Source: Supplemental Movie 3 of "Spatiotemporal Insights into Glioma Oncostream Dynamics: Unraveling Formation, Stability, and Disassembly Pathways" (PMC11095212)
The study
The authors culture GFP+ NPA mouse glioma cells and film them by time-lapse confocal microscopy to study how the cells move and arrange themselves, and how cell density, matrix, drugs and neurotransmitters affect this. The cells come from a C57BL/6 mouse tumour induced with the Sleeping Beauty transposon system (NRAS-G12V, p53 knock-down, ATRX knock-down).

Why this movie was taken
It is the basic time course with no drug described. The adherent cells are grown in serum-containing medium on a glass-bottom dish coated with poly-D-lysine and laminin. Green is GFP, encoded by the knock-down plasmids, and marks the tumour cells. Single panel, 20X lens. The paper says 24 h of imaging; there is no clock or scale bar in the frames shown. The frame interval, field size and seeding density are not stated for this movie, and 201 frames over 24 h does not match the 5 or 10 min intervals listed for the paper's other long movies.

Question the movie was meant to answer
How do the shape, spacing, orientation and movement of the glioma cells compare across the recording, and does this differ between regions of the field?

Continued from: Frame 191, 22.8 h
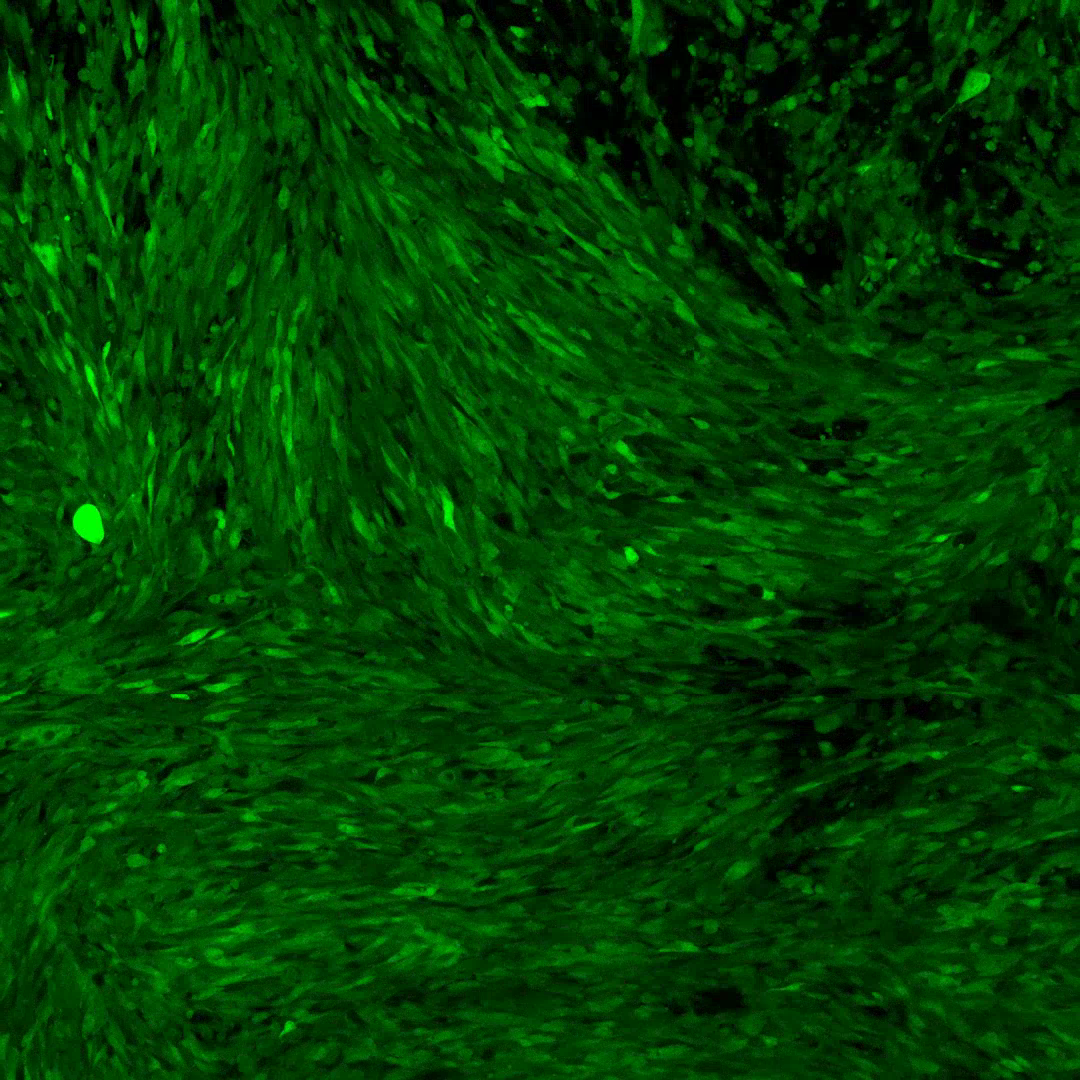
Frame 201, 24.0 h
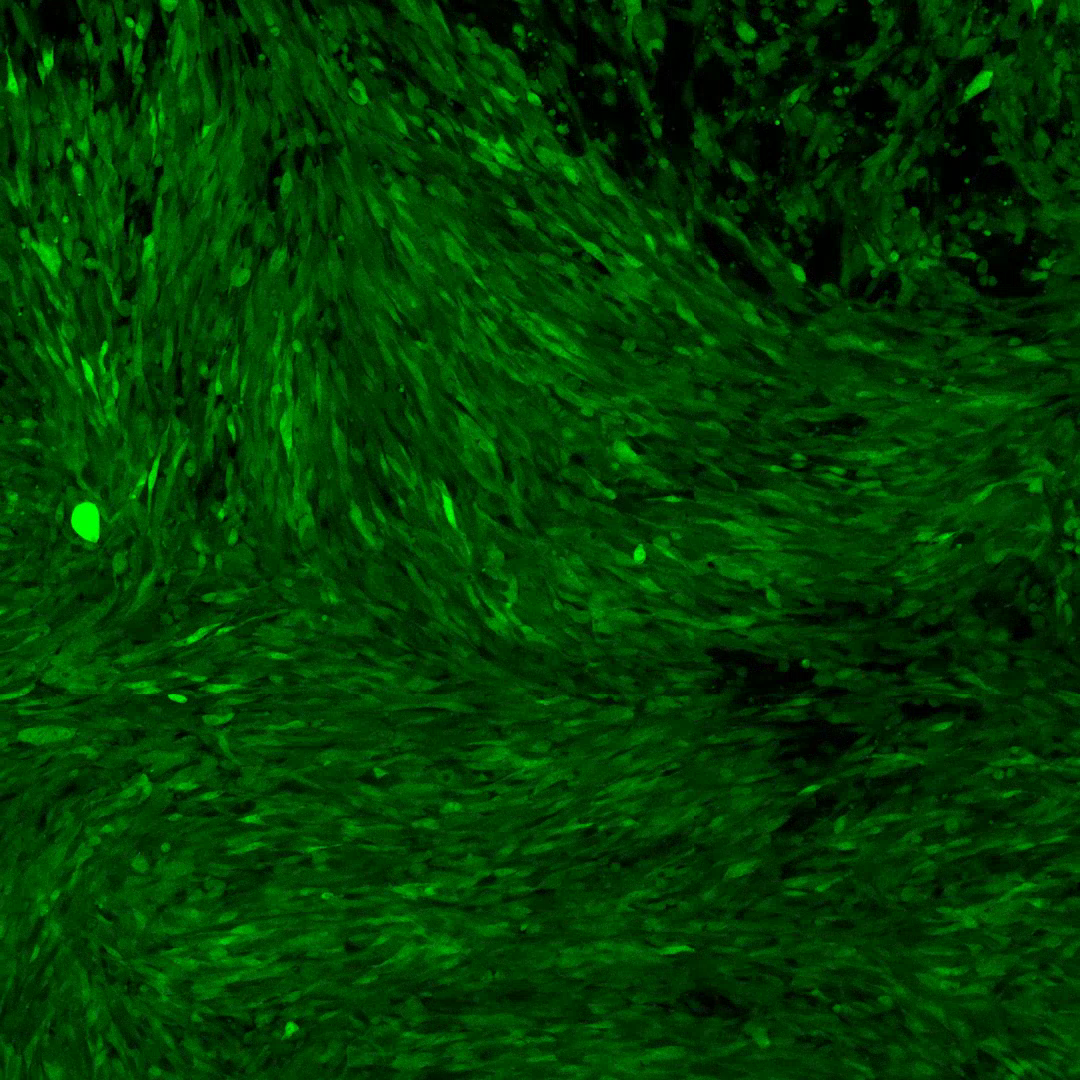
The glioma sheet is separating from the loose cells in the bare area, probably because aligned edge cells hold to each other and pull along the margin more strongly than they bind that clump. From about 23.4 h small gaps open at the clump's base, and by 24.0 h only thin strands seem to bridge it. Dark ground beside the base grows clearer against a straighter edge, so the local takeover I described at 22.8 h is partly reversed. The teardrop farther in loses its fine process and stays put.

Within the sheet, the lens-shaped gap narrows again, while the patchy gap lower down merges into darker openings: tearing and resealing continue side by side.

Over the day, alignment rises steadily and the dense regions end as long, parallel spindles whose axes differ by domain. The upper sparse cells cover more ground than at the start but share no axis. The brightest giant has crept about one body length, mostly since midday of the recording. Aligned cells move mainly along their axis, both ways in similar numbers, and slow to under half their early displacement. In glioma slices this two-way pattern is called a stream, and one-way movement a flock (PMC9232499); here I see the first without the second, though each cell's direction seldom lasts.

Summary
These glioma cells build order by gripping the substrate, elongating and lining up with the neighbours they touch. At 0.0 h the dense side is only weakly ordered, steep above and shallow below, while most sparse-side cells are round. Local alignment then climbs steadily, roughly doubling by 24.0 h, and the two weak tilts of the dense side sharpen into a chevron that is clear by about 7 h and lasts. On the lower sparse side, flat patches grow from about 5 to 6 h and merge into a shallow-slanting layer, whose cover rises from roughly 40-45% at the start to about 95%. The sheet still tears and reseals along cell axes. The uppermost sparse patch fills only to about 60% and never shares an axis. Aligned cells slide along their axis in both directions, in similar numbers, and slow as they pack. Cells also divide: more than a dozen round cells split into two equal bodies across the day, sometimes with the daughters in line with the local axis. Spreading and contact probably drive the ordering, with division adding cells. In mouse gliomas, too, proliferation does not explain such fascicles, and division planes lie across their axis (PMC9232499). GFP shows neither adhesion nor force.

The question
The movie answers most of this. Shape, spacing and orientation differ by region: dense-side cells are more elongated and packed, with axes that vary by domain, whereas sparse cells begin round and gapped. The lower sparse side catches up after several hours' delay; the upper patch does not. Movement also changes. Tracked cells in the dense regions shift about one round-cell width per 1.2 h early and under half that by the end, and movement along the axis grows from about 1.5 to over 2 times that across it. In the upper patch cells stay faster and less axial. Two-way movement is what earlier work calls a stream, as opposed to a one-way flock (PMC9232499, PMC7244185). Directions persist weakly, so this is closer to shuttling within lanes than to long-range transport, and tracking favours brighter cells. Density was not varied here. In the paper's companion movies the denser culture becomes strongly aligned and the sparser one does not, which supports a role for density.

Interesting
1. The upper sparse cells spread but do not align, and edge spindles run along the bare ground, invading it only briefly. This patch started with the lowest cover, so it may simply lag below a density threshold; poor coating or damaged cells are alternatives. In the paper's movie without laminin, seeded more thinly, cells clump and do not align across the field. Longer filming, laminin staining, a viability dye and reseeding the patch would separate these.

2. Gaps open as lenses parallel to nearby spindles, then partly reseal (13.8 to 24.0 h). Side-to-side adhesion may be weaker than end-to-end grip, so tension splits the layer along its axis. I am moderately sure of the pattern and unsure of the force. Traction microscopy, laser cuts and myosin inhibition would test it.

3. The brightest giant repeatedly grows and retracts spikes in place for about 10 h, then smooths into an oval and creeps sideways by about one body length, near where steep and shallow domains meet. It may be polyploid or senescent, and may be carried by its neighbours once they pack. This is speculative for one cell. DNA and senescence stains, z-stacks and ablation would test it.

